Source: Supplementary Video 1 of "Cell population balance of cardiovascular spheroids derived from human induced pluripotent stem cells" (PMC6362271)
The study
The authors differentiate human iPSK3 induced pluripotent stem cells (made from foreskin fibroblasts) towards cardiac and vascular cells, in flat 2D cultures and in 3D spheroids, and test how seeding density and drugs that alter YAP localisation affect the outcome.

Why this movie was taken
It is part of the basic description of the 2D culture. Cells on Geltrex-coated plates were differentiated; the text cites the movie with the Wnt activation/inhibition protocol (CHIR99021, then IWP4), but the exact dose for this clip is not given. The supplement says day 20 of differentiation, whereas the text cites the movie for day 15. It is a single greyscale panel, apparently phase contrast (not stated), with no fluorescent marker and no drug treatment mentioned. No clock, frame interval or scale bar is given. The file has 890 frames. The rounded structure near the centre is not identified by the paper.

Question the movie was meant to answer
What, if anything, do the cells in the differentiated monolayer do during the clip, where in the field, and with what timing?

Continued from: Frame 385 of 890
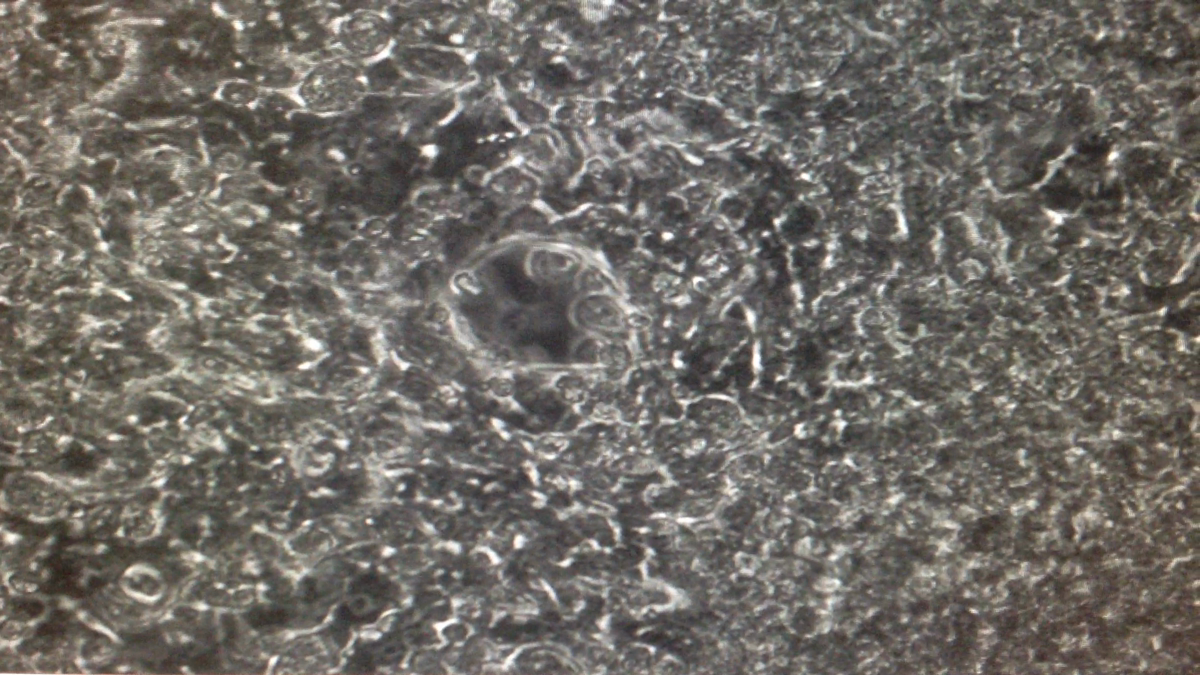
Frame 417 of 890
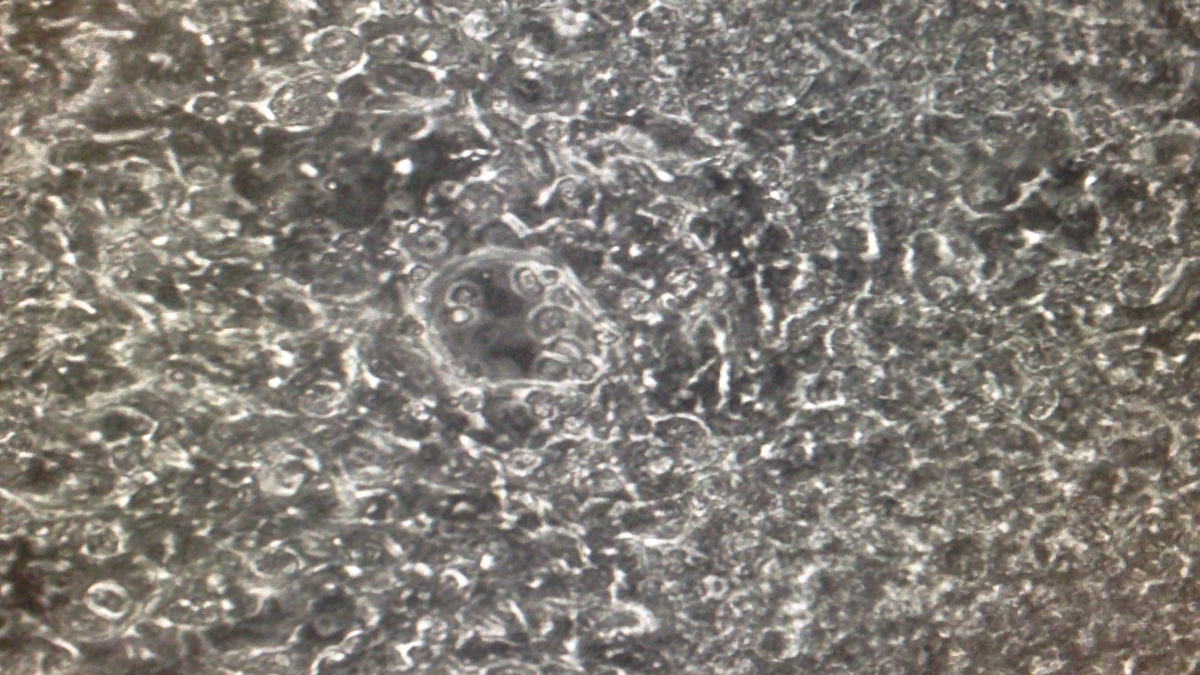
The sheet completes relaxation from the sixth twitch and rests. As crossbridges probably detach and load on the wall falls, its tented corner eases at frame 390 and rounds off by about 395, when the round cell outside is also back. Once shared drift is allowed for, the wall's remaining displacement is small here, so the change in shape is the clearer evidence of unloading.

Inside, the curved body at the corner gives way to bright fragments and a bright point by 389–391, then a faint ring by 396, and the familiar pair is back by 399–406. This progression strengthens the view that bodies move and change focus rather than being lost. A body near the far upper wall sharpens slightly earlier, so the twitch disturbs the contents across the cavity.

With onset near frame 368, the pair again returns about 31 file frames later. Stillness through 417 fits the pause before the next depolarisation, predicting a pull near 434.

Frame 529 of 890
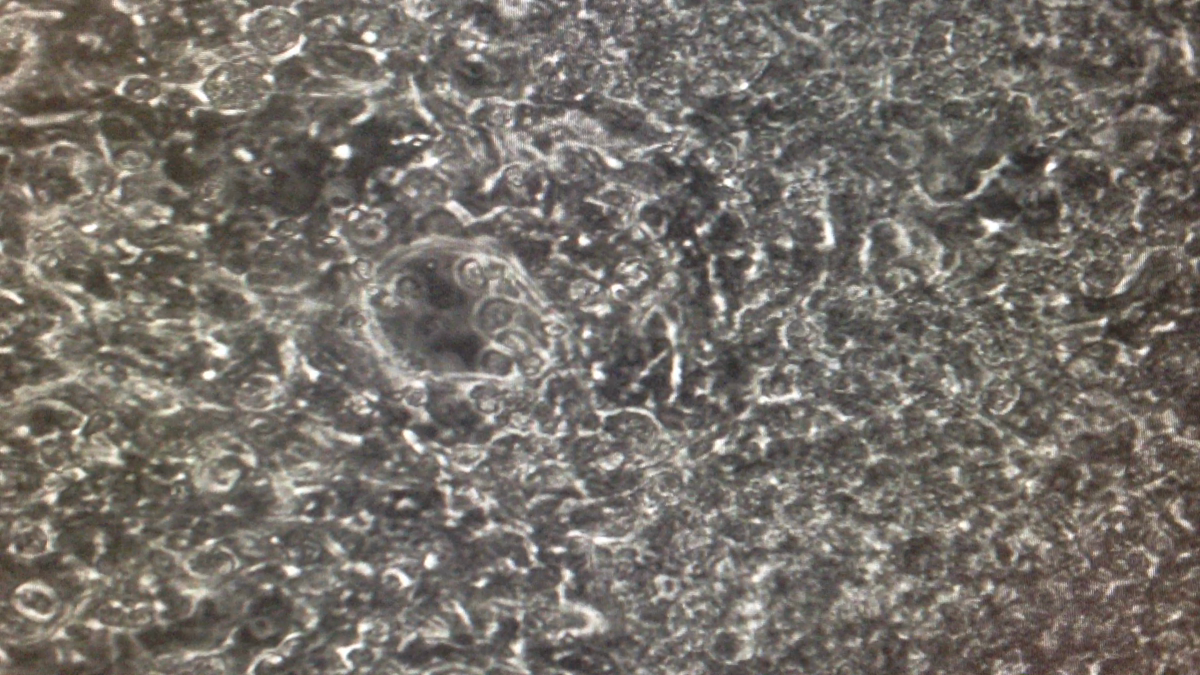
The sheet completes a seventh twitch and is recovering from an eighth. The seventh begins at frames 433–435, as predicted: at 436 the pair is fading and the outer cell is blurred. Deformation peaks at 441–445. By 454 the stretch around the cavity has largely been released, though a small ring and bright point still sit by the near wall, and by 473 both wall and pair are at rest.

The tissue rests until about 499, when the eighth twitch begins. By 510 the wall is tented again with a bright body at its corner, close to peak, and by 529 it has rounded off while the pair returns as faint rings. Both intervals are about 66 file frames. After two shorter ones of 60–63, spacing has held at about 64–66, as expected of steady automatic depolarisation in coupled cardiomyocytes, with no sign of fatigue or a dropped beat.

In both twitches cells on either side of the cavity draw together while the region holding it is stretched, so the same mechanical pattern recurs.

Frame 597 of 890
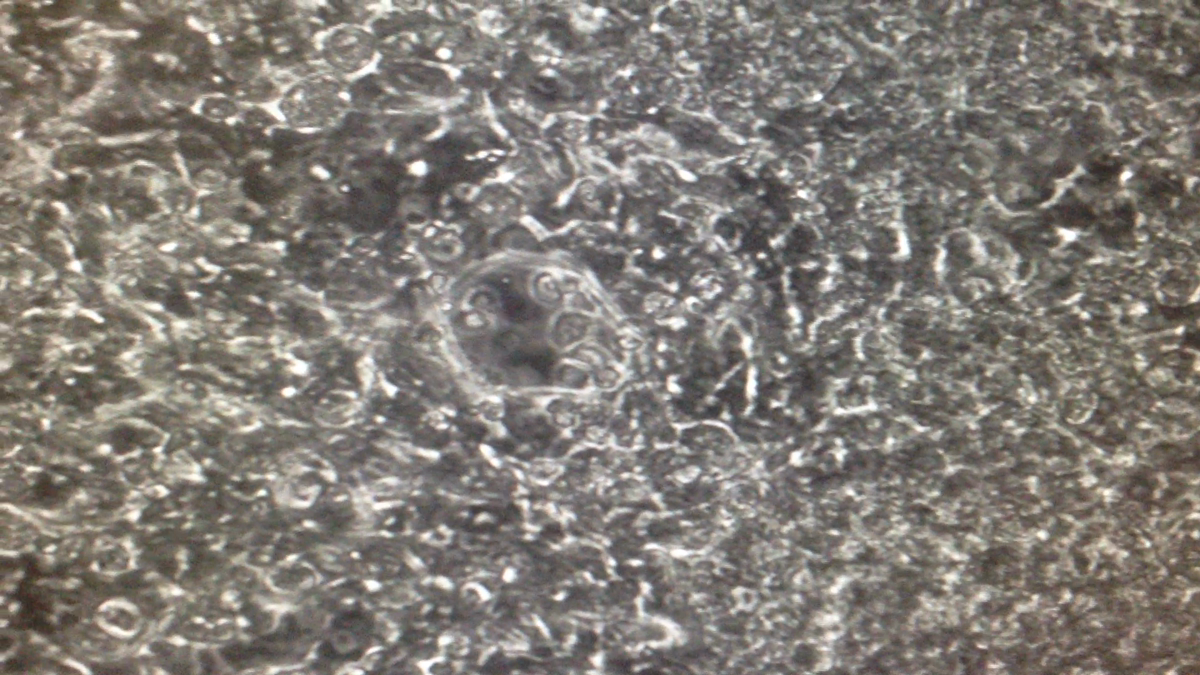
The sheet completes recovery from the eighth twitch, rests, and fires a ninth on schedule. The paired bodies are sharp again by frame 540, and the wall stays smooth through 563. The pull begins at about 565–567, some 65 file frames after the eighth. By 574, near peak, the near wall is drawn to a corner toward the neighbouring sheet and the pair has gone. Cells on both flanks of the cavity again draw together. This fits regular depolarisation of coupled cardiomyocytes, with activation and calcium clearance probably little changed from beat to beat.

By 586 the wall is rounding off, with a bright point just inside it, and by 597 the pair is back but soft, about 32 file frames after onset. The large displacement of the whole field late in this interval is drift.

A round body on the wall remains visible at 574 and 586, separate from that bright point. Some curved bodies I assigned to the displaced pair at earlier peaks may therefore have been this wall-associated body.

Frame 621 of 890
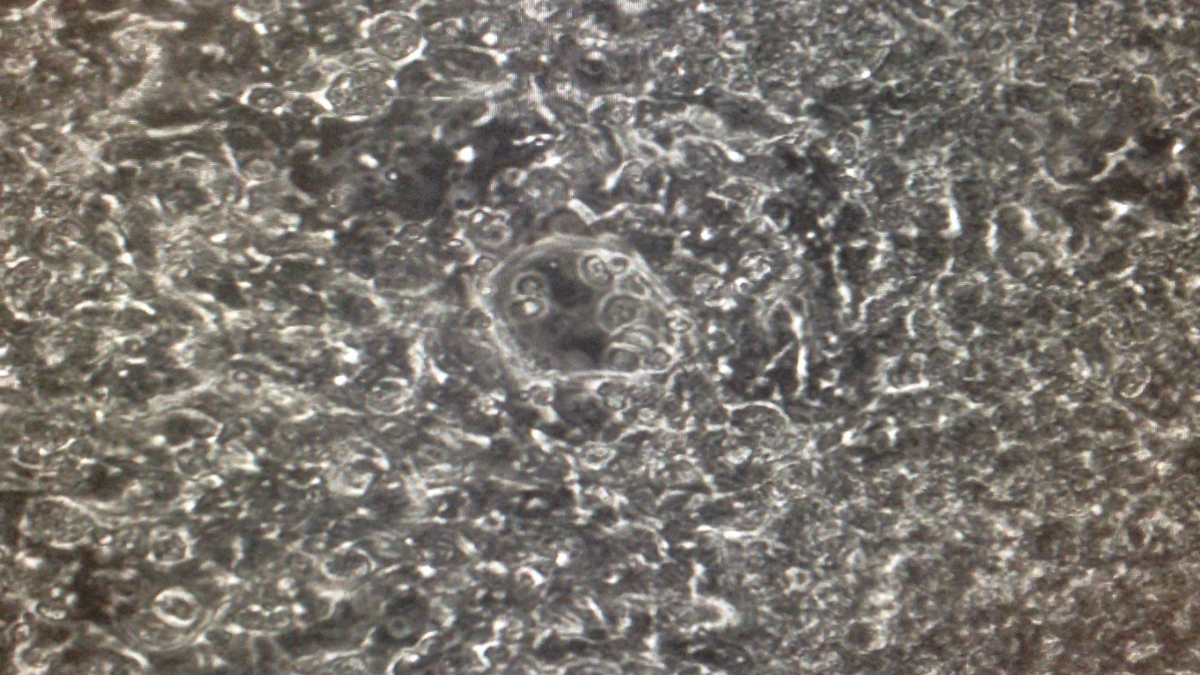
The sheet finishes settling from the ninth twitch and then rests, with no early or extra contraction. The near wall keeps its smooth curve and its distance from the opposite wall, and the outer round cell stays visible. The whole field moves substantially, but cavity, neighbouring sheet and distant cells travel together, so this is drift rather than traction.

The paired bodies are back at 597 but still soft, and become crisp only by about 605–609, some 40 file frames after onset. The wall was already smooth, which again suggests that bodies inside the cavity settle passively after contractile load is released, although a small focus change or blur from the fast drift could add to this.

Quiet through 621 fits a diastole-like pause while the cells await their next depolarisation. With the ninth onset near 565, a 64–66-frame interval predicts the tenth near 630.

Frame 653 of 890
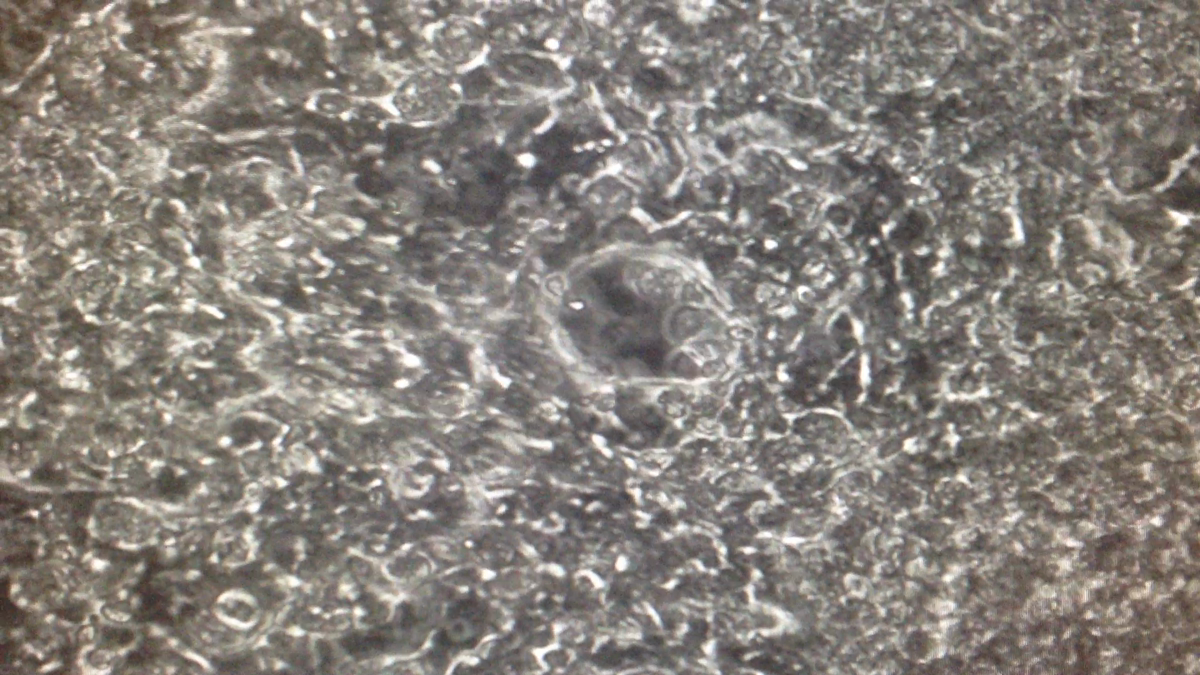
The sheet fires a tenth twitch within the predicted window and is partway through relaxing. The paired bodies are still sharp at frame 632, and shortening starts at about 631–633. By 637 the pair has dissolved into a faint smear and the outer round cell has lost its outline, while cells in the neighbouring sheet shift away from the cavity against the field's shared drift and those beyond the opposite wall shift the other way. Ten onsets average about 65 file frames apart, with the two shortest intervals first and no dropped beat seen.

The wall is drawn toward the neighbouring sheet at 642, near peak, and rounds off by 653, when about half the stretch or more has been released. A ringed body stays on it at 648 and 653, while a separate bright point appears just inside at 653, as it did during the ninth recovery. This strengthens the view that the ring belongs to the wall and the point is probably one of the pair returning toward focus. The contents across the cavity remain blurred, so passive settling is unfinished.

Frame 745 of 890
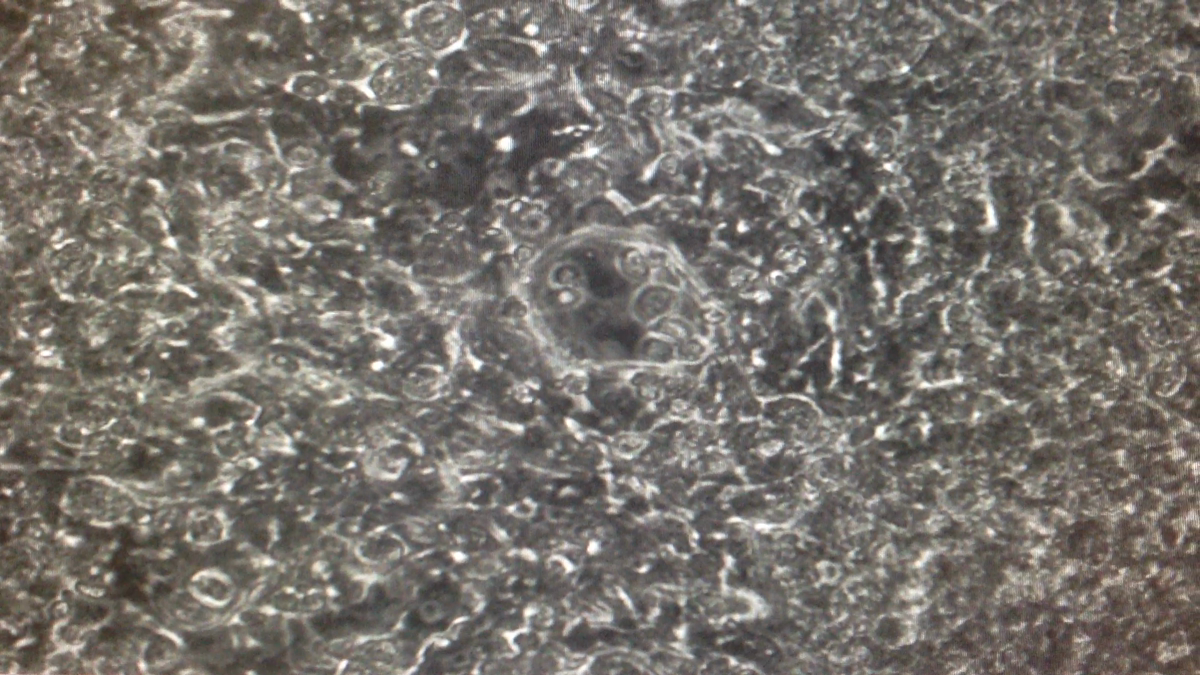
The sheet finishes recovering from the tenth twitch, rests, and completes an eleventh, so the alternation of brief contraction and longer pause continues. The pair is back by about frames 665–668, some 33–36 file frames after onset, and the wall stays smooth through 699. The pull begins at 701–703. By 714, near peak, the near wall is drawn to a corner toward the neighbouring sheet, the pair is gone and the outer round cell has broken into bright specks. This interval is about 70 file frames, the longest so far, which could be a slightly slower approach to the next depolarisation, though one interval cannot show a trend.

The outer cell reappears by about 725–730, before the pair, which returns by 735 and is clear by 745, again suggesting that the contents settle after the wall unloads. At rest, the ringed body on the wall and the pair are visible together, confirming that they are separate.

The later field-wide shift is drift. The next pull should begin near 767–772.

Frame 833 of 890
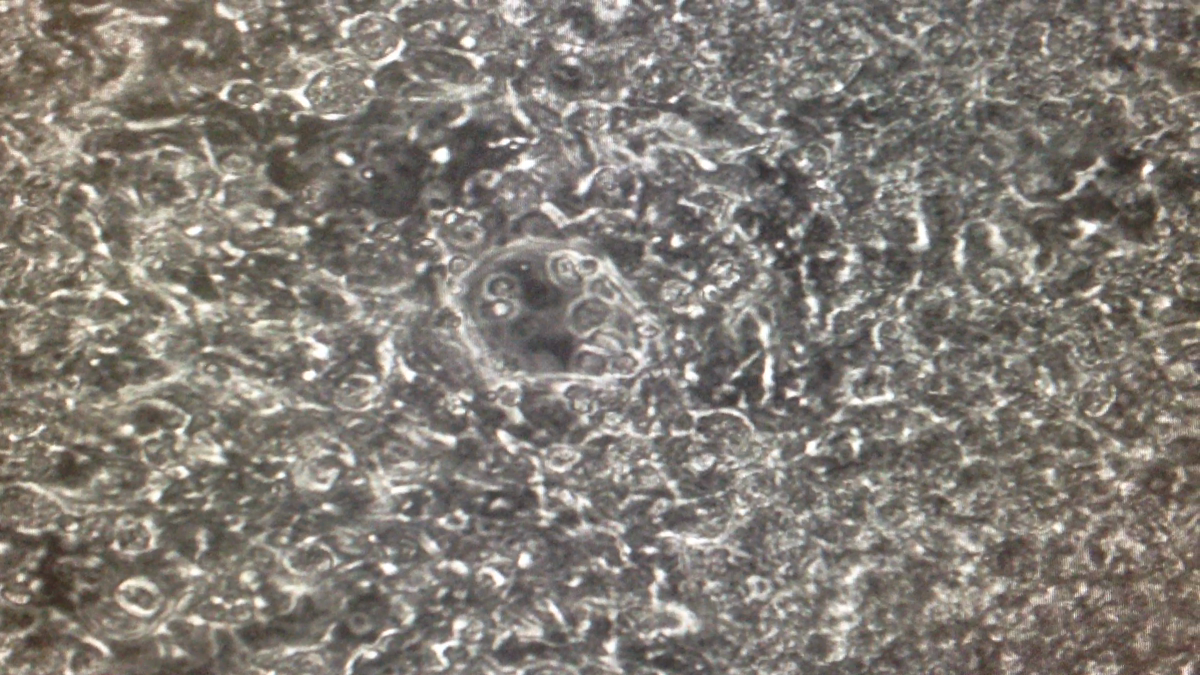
The sheet completes a twelfth twitch within the predicted window, then returns to rest. The tissue is quiet until about frame 771, when cells on both flanks begin to draw together. By 774 the paired bodies have smeared into a faint streak, while the wall is still largely smooth and the outer round cell is still recognisable, as expected in early shortening. Deformation peaks at 779–781. At 789, about half released, the near wall still forms a corner with a bright curved body against it, the outer cell lacks its outline and bodies across the cavity remain blurred together.

By 804 the wall has rounded off and the pair is back but soft; it is crisp by 818, again as though the contents settle after the wall unloads. This interval is again about 69–70 file frames, against 60–63 for the first two and 64–67 for most of the rest. Pacemaker-like depolarisation is probably slowing slightly, with no dropped beat. The tissue remains at rest through 833, with only shared drift, and the next pull should begin near 840.

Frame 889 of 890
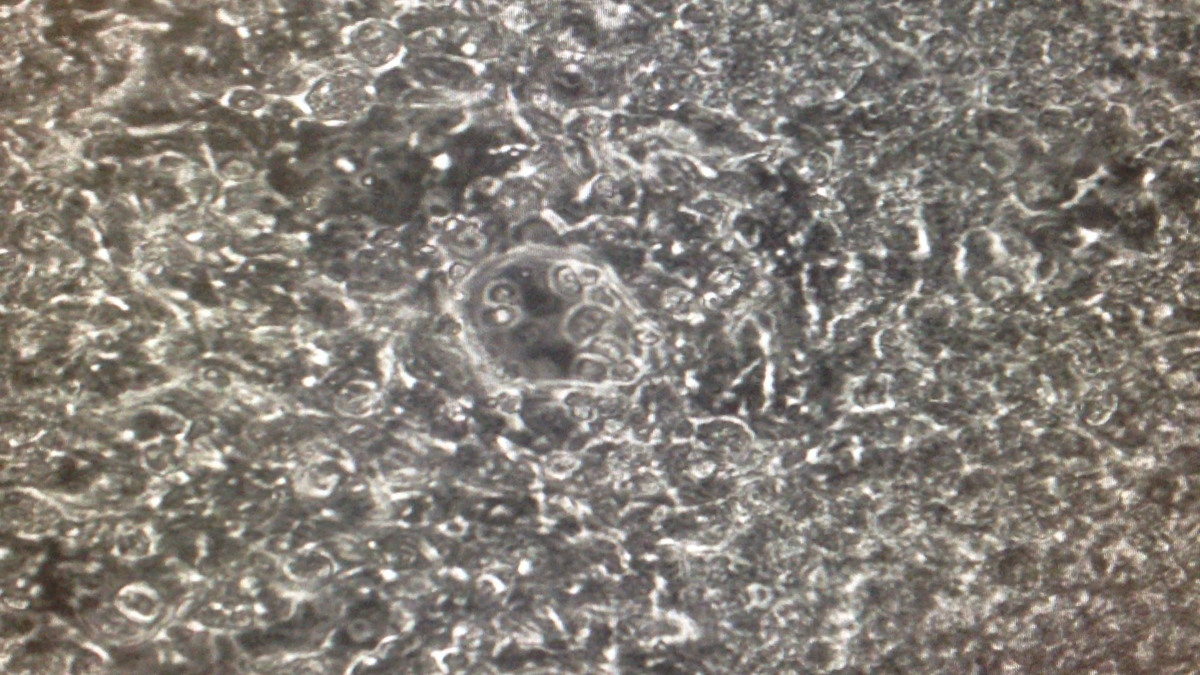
The sheet fires a thirteenth twitch, relaxes and ends the movie at rest. Shortening starts at about frames 839–841, as predicted; the pair is still distinct at 842 but already softening. Near 849–852 the near wall is tented toward the neighbouring sheet and the pair is gone. By 861 the wall has rounded off with a bright point inside it, and the pair returns as faint rings at 870–873 and is crisp by 880. The familiar fast pull, slower release and delayed settling suggest that contraction and calcium clearance are little changed.

The beat has slowed gently over the clip, from about 60–63 file frames at first to about 70 at the end. The time the pair stays out of view holds near 26–32 frames, while the time it stays visible between pulls lengthens from about 32 to 40. The extra time therefore falls in the pause, as expected if pacemaker depolarisation, rather than the twitch itself, has slowed.

Over the clip, tissue on both sides of the cavity shortens rhythmically and stretches the region between, as expected of a coupled, spontaneously beating cardiomyocyte sheet. Cell identity, pacemaker site and true rate remain unknown.

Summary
The differentiated iPSK3 sheet beats across much of the visible field, as expected of coupled, spontaneously active cardiomyocytes. In each beat tissue on both sides of a cavity-like structure shortens, and the region holding the cavity is stretched between them. Depolarisation would release calcium, myosin would shorten the cells, and calcium removal would let stretched tissue recoil; the movie shows only the mechanics.

Pulls begin near frames 49, 109, 172, 238, 304, 368, 434, 500, 565, 632, 702, 771 and 840. Each is largely complete within a few frames, peaks about 8–12 file frames after onset, and is half released by about 16–22. Paired bodies inside the cavity become visible again about 30–35 file frames after onset, followed by rest.

The clip opens in the relaxation of an earlier twitch: frame 1 resembles the half-released state at frame 385, and the pair returns by about frame 19. That makes fourteen beats in all. The resting form looks much the same at frames 621 and 889, while shifts carrying the whole field together are drift.

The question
The movie shows that the cells contract repeatedly, where, and in what relative rhythm: compare the half-released state (385) with rest (621, 889), and the rapid shortening at 49–51, 175–177 and 241–243. Motion is easiest to see at the cavity's near wall, but cells beyond the opposite wall move the other way in the same beats. Cells crowd together on both flanks while the cavity region widens. Both flanks start together as far as the movie can resolve, so no direction of spread can be read. Intervals lengthen from about 60–63 file frames at first, through about 64–67, to 69–70 at the end, with no dropped beat seen. Beats per minute cannot be given without a true frame interval. Cardiomyocyte identity, pacemaker site and the nature of the cavity remain unresolved.

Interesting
First, the cavity sits in tissue that is stretched while both flanks shorten, and its near wall forms a corner at each pull. The patch may hold few or weak cardiomyocytes, or may simply be softer because of the cavity. In other hiPSC cardiomyocyte sheets, contraction began at several sites and the central region was suggested to be passively stretched (PMC7511828). The deformation pattern is well supported; its cause is not. Calcium imaging with displacement mapping, then cardiac troponin T staining, would separate these.

Second, the paired bodies recover slightly after the wall does. They may be loosely attached cells or debris, tilted out of focus and settling in fluid or soft matrix, or may need nearly complete recoil to return to focus. The delay is repeatable, so I am fairly confident of it, but not of its cause. Fast z-stacks, a viability dye, and endothelial and epithelial markers would test this and identify the lining.

Third, beating slows by about 10–15% over the clip. The pair stays out of view for a steady 26–32 file frames per beat, while the visible rest between pulls lengthens from about 32 to 40, so the pause rather than the twitch is growing. Slower pacemaker depolarisation would do this, perhaps through cooling outside the incubator; hiPSC cardiomyocytes beat more slowly at lower temperature (PMC10098744). The trend is clear in file frames, but uneven frame capture cannot be excluded and the cause is a guess. Longer, timestamped recordings under controlled temperature and CO2, ideally with voltage imaging, would settle it.

